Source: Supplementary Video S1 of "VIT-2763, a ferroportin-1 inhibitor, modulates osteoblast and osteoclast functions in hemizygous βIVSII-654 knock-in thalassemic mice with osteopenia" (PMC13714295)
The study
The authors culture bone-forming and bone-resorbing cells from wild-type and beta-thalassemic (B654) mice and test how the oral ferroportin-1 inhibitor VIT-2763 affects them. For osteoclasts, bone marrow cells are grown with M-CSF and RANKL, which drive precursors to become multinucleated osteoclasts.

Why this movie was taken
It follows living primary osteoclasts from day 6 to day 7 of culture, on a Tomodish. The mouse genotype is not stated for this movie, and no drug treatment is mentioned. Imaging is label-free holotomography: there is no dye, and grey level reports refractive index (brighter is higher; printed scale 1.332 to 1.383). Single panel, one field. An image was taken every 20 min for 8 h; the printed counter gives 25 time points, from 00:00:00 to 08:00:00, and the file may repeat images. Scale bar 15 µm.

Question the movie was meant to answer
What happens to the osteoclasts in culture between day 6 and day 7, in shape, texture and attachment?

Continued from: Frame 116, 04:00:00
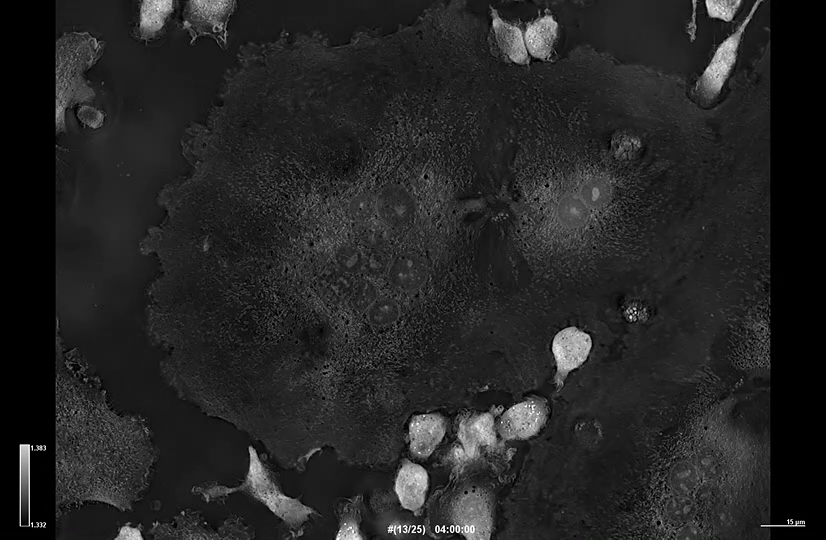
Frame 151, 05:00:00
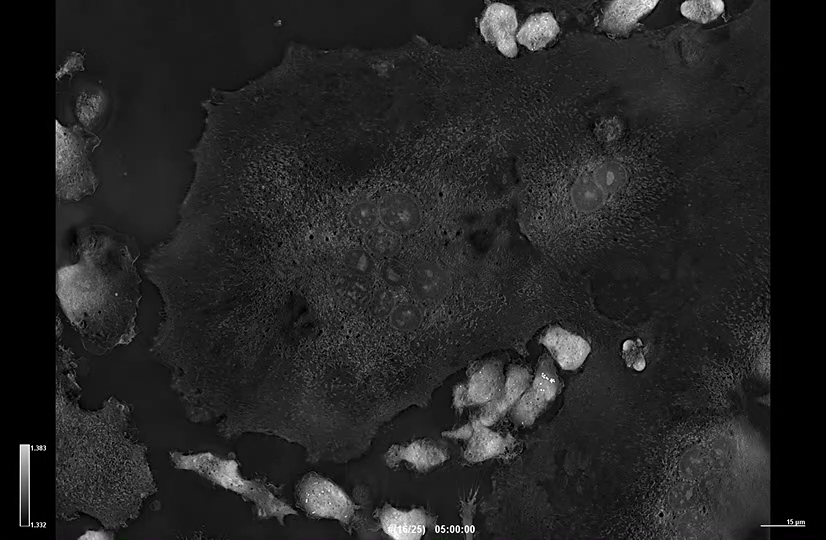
The osteoclast is trading ruffles for tension: its scalloped left and upper-left edge becomes straighter, with pointed corners, as expected when protrusion slows and contractile margins pull between remaining adhesions. The margin facing the small cells retracts into an oblique edge, mostly between 04:40 and 05:00, and the small cells crowd alongside it. The rest stays spread, so the release is local so far.

The small cell covering the upper end of the former cleft has moved off, exposing an unbroken sheet there. That strengthens the case for fusion with the neighbour, although the nuclear groups remain apart and overlap is not excluded. Lower along the former border, the sheet holds a rounded, organelle-poor window, either very thin cytoplasm or a small gap left between the joined margins.

In the neck, the star has gone. An organelle-poor slot widened by 04:40, then broke into irregular patches as rod-filled cytoplasm spread around them, favouring contraction followed by relaxation. Rods now pass above and below the patches, which supports continuous cytoplasm between the lobes, though the smaller lobe keeps a sharp edge there. The large lobe's lower patch is creased with radiating streaks, suggesting a new focus of tension.

The vesicle cluster at the former border has condensed into a bright, lobed body, probably a dying fragment or debris.

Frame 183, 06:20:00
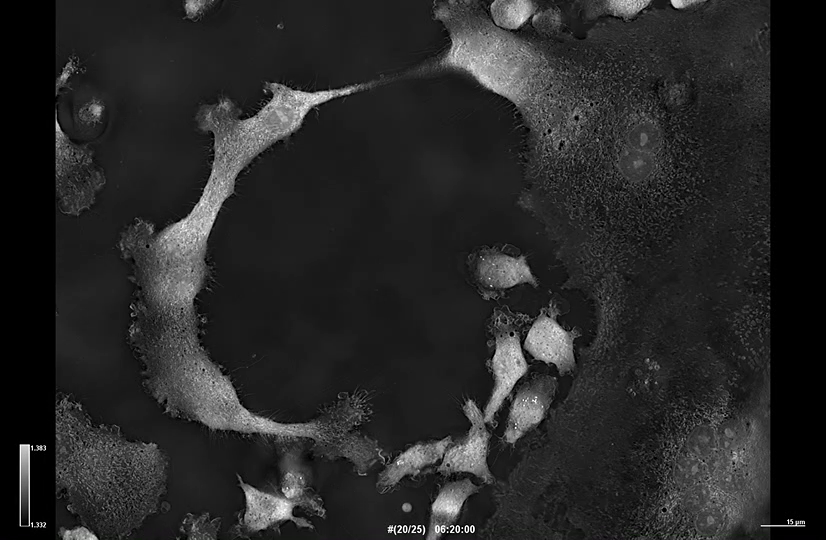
The main osteoclast has lost its hold beneath the large lobe and contracted. It was still spread at 05:20, but by 05:40 the margin facing the small cells had swept tens of micrometres inward through the neck region, and by 06:00 only a crescent remained along the opposite edge, joined by its upper arm to the smaller lobe's sheet. The oblique retraction seen at 05:00 was probably the start. Podosome loss on that side, with actomyosin pulling toward the surviving adhesions, could explain both direction and speed.

The cytoplasm has been gathered rather than lost: the crescent is thick and high-index and still carries nuclei, arguing against lysis. By 06:20 its outer lamella has withdrawn and its upper arm has stretched to a thin strand. One clear nucleus lies on the crescent's side, while the sheet's thick corner holds faint ones well apart from the original pair, so they probably came from the large lobe. The large lobe itself is being divided, which supports a single syncytium rather than two overlapping cells. Cultured mouse osteoclasts can divide into nucleated compartments linked by thin bridges (PMC3349023). Fine spikes along the edges are probably retraction fibres.

The binucleate lobe stays spread with the neighbour, and small cells enter the vacated ground. At the former border, the dense lobed body loses its high index between 06:00 and 06:20, as if digested or emptied.

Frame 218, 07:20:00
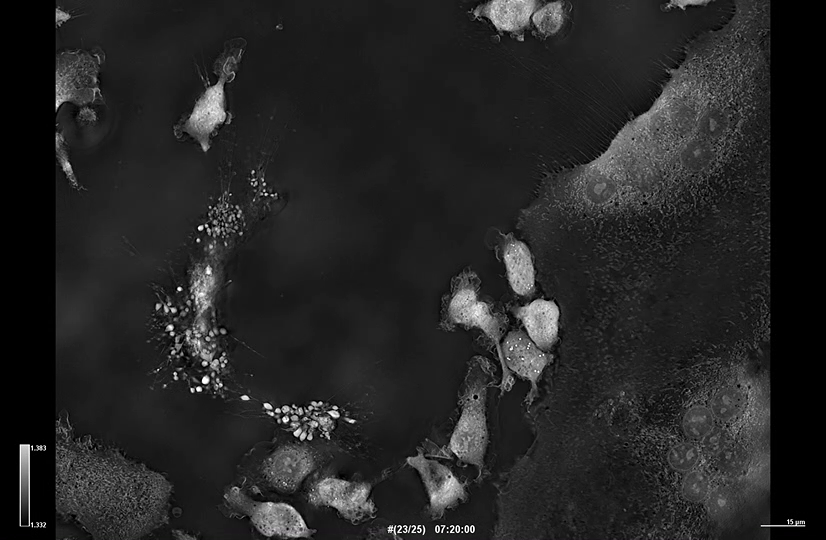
The part of the large lobe that pulled away has died, probably by apoptosis. By 06:40 it had condensed into a dense, blebbing mass, with only a faint strand to the sheet and a tail still flat. By 07:00 the strand was gone, the tail had collapsed, and the mass was breaking into round, high-index bodies among beaded retraction fibres. At 07:20 those bodies lie in scattered clusters with no clear nuclei. In apoptosis, caspase-cleaved ROCK1 drives forceful contraction and blebbing (PMC8087448), which fits this sequence, and dense, discrete fragments argue against simple lysis, though no death marker was used. The earlier contraction was probably the prelude.

The rest of the large lobe was saved with the sheet. From 06:40 its thick corner holds nuclei beyond the original pair, and by 07:20 at least three extra lie with that pair in one rod-filled cytoplasm. The syncytium has therefore divided its nuclei between a dying part and a surviving one, and severing the strand may have kept death out of the survivor so far. In cultured osteoclasts, fission can likewise leave one compartment with apoptotic nuclei (PMC3349023).

Between 07:00 and 07:20 the sheet's upper corner recoiled into a thickened, taut margin trailing parallel retraction fibres. The small cells stay intact and motile; some lie beside the remains, but none visibly engulfs them.

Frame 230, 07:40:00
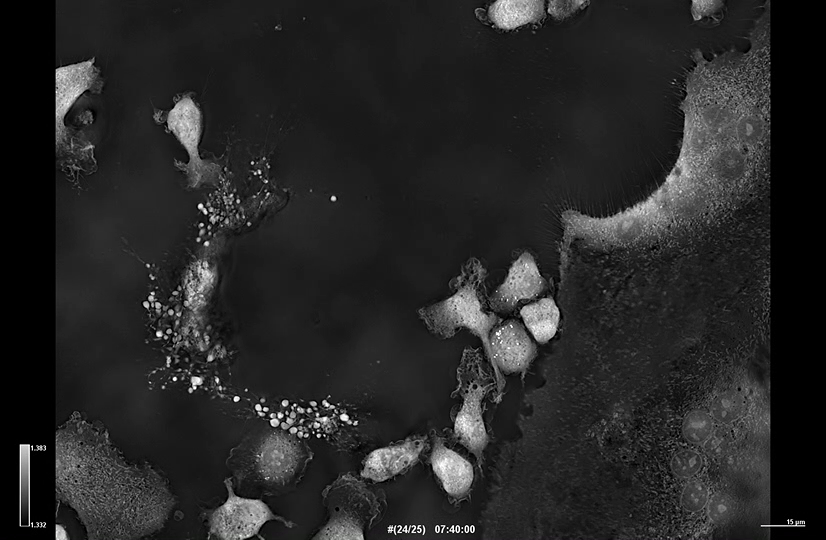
The surviving osteoclast sheet is now losing its own hold, along the upper margin that had already begun to recoil. That margin has swept inward by roughly 20 µm into a smooth, concave arc, pinned at a pointed corner above the small cells and trailing radiating retraction fibres. Arcs like this form when actomyosin pulls an edge between the few adhesions that remain, and the cytoplasm piles up behind it in a thick, higher-index band. The upper nuclei, the original pair with those inherited from the large lobe, shift inward but keep clear outlines and nucleoli, so this is contraction rather than visible death. It does resemble the dead part's early retraction, so the same process may be starting here.

The lower nuclear group barely moves. Between the two groups the thin sheet shows fewer distinct rods, perhaps because organelles were drawn into the band, though focus could contribute.

The apoptotic bodies disperse slightly. A small cell now reaches the upper cluster, possibly an early step in clearance, but no uptake is visible.

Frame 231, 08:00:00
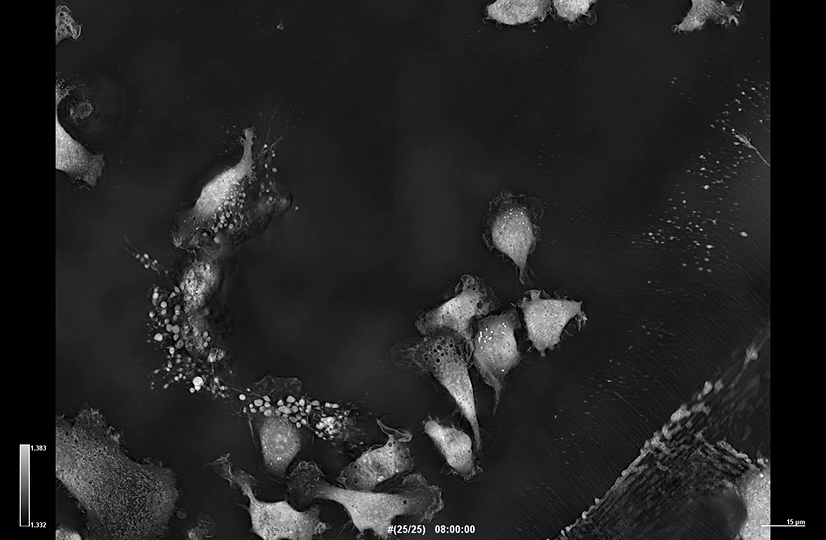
The surviving osteoclast sheet has now collapsed. Within 20 min its margin swept inward by up to about 75 µm, so the sheet that held both nuclear groups has shrunk to a wedge at the edge of the field. Both groups withdrew behind one margin, as a fused cell would. Its former ground is covered with parallel retraction fibres carrying small beads, as expected when adhesions fail almost together and actomyosin hauls the cell body away, leaving membrane tethers. The new margin is thick and knobbly, perhaps blebbing, and the cytoplasm behind it is thrown into ridges parallel to it, probably compressed folds.

This repeats the first part's contraction, so the same process may be under way. However, no nuclei are visible and much of the cell may lie outside the field, so death is not shown.

The small cells did not retract with it; they remain ruffled and motile. A third large, flat cell, partly in view at the opposite edge of the field, also keeps its hold and its rod-filled cytoplasm. Collapse is therefore not general to all cells here, although a stress that the collapsing cell tolerates less well remains possible. One small cell now overlaps the upper apoptotic bodies and another reaches around the lower cluster, making clearance more plausible, though engulfment is unproven.

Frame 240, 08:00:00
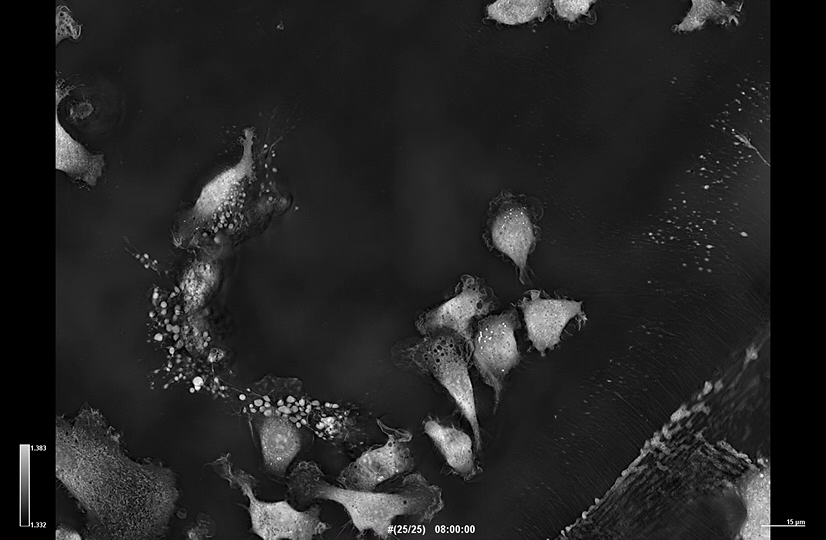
The cells have not acted in this interval: the clock still reads 08:00:00 and every fibre, fragment and margin is unchanged, so the movie ends without showing whether the retracted sheet dies.

The held view does show that the small cells are still polarised. Several have a broad, ruffled front and a narrow tail, as migrating macrophage-like cells do, and one is packed with round, low-index vacuoles, probably macropinosomes. Their health does not rule out a shared stress, because M-CSF and especially RANKL support the survival of mature osteoclasts (PMC3126821), which might fail first. The third large cell, still flat at the field's edge, shows that not every large cell has failed, although its nuclei are out of view and its identity is unproven.

Over 8 h, then, the giant cells went from thin, constantly remodelled sheets to contraction and detachment. Part of the main osteoclast tore away and fragmented in an apoptosis-like way, while the remaining sheet, carrying some of its nuclei, retracted later to an unknown fate. This fits the short life of mature osteoclasts, but one field without a death marker cannot identify the trigger.

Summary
Mature osteoclasts are multinucleated cells built by fusion and, on a dish, stay spread by balancing actin protrusion and podosome adhesion against actomyosin contraction. From 00:00 to about 03:20, the giant cells kept that balance: their margins ruffled, scalloped and retracted locally, probable macropinosomes came and went, the smaller lobe overran the remains of a dead cell (01:20–01:40), and the nuclei stayed smooth. The cleft between the smaller lobe and its neighbour narrowed by 02:20 and was lost by 03:40–04:00, probably through fusion; the two later retracted behind one margin, but no nuclei were seen to cross. By 05:00, the large lobe had straight, taut edges and was withdrawing from the small cells. It contracted to a thick crescent by 06:00, and its upper arm thinned to a strand that was gone by 07:00. The severed part broke into round, dense bodies by 07:20, which resembles apoptosis, the term the authors use in the movie's caption. At least three of the large lobe's nuclei probably stayed with the surviving sheet, which recoiled by 07:20 and had collapsed toward the edge of the field by 08:00; its fate is unknown. The small, probably mononuclear cells and a third large, flat cell remained attached.

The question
The movie answers this largely for one cell. In shape, the giant osteoclasts went from broad, thin sheets (00:00–05:00) to contracted, thick remnants (06:00–08:00). In texture, evenly dispersed rods and granules gave way to dense fragments in the severed part (07:20) and to a ridged, knobbly, higher-index margin in the remaining sheet (08:00). In attachment, local remodelling gave way to large-scale detachment, clearest at 05:40–06:20 and 07:40–08:00. The sequence is clear for these cells. However, one field without death or adhesion markers, genotype or a control cannot show whether normal ageing, survival-factor depletion, imaging stress or thalassemia caused it.

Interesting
First, the osteoclast divided its nuclei between a part that died and a part that survived at least 40 min longer (06:20–07:40). The neck between the lobes, which repeatedly puckered and thinned, was not the breaking point; the final strand ran through the large lobe's own stretched arm. In culture, osteoclast fission can leave one compartment with apoptotic nuclei (PMC3349023), so the tear may shed a dying part; equally, contraction may have torn the cell by chance. The nuclear partition is moderately certain, its purpose is not. Nuclear and caspase reporters, with myosin inhibition, would test this.

Second, the two regions collapsed in sequence, the second starting about 100 min after the first. They shared cytoplasm before the strand broke, so a death signal may have passed across, or both may have met the same stress. The order is clear, the cause is not. Dye-transfer reporters, fresh M-CSF and RANKL, and reduced illumination could separate these.

Third, cells of both kinds met dead remains. The smaller lobe overran a dead cell's vesicle cluster and carried it inward (01:20–02:20), and small cells reached the apoptotic bodies within about 20–40 min (07:40–08:00). Contact or overlap is visible, but uptake is not. A pH-sensitive label on the remains and longer imaging would test clearance.

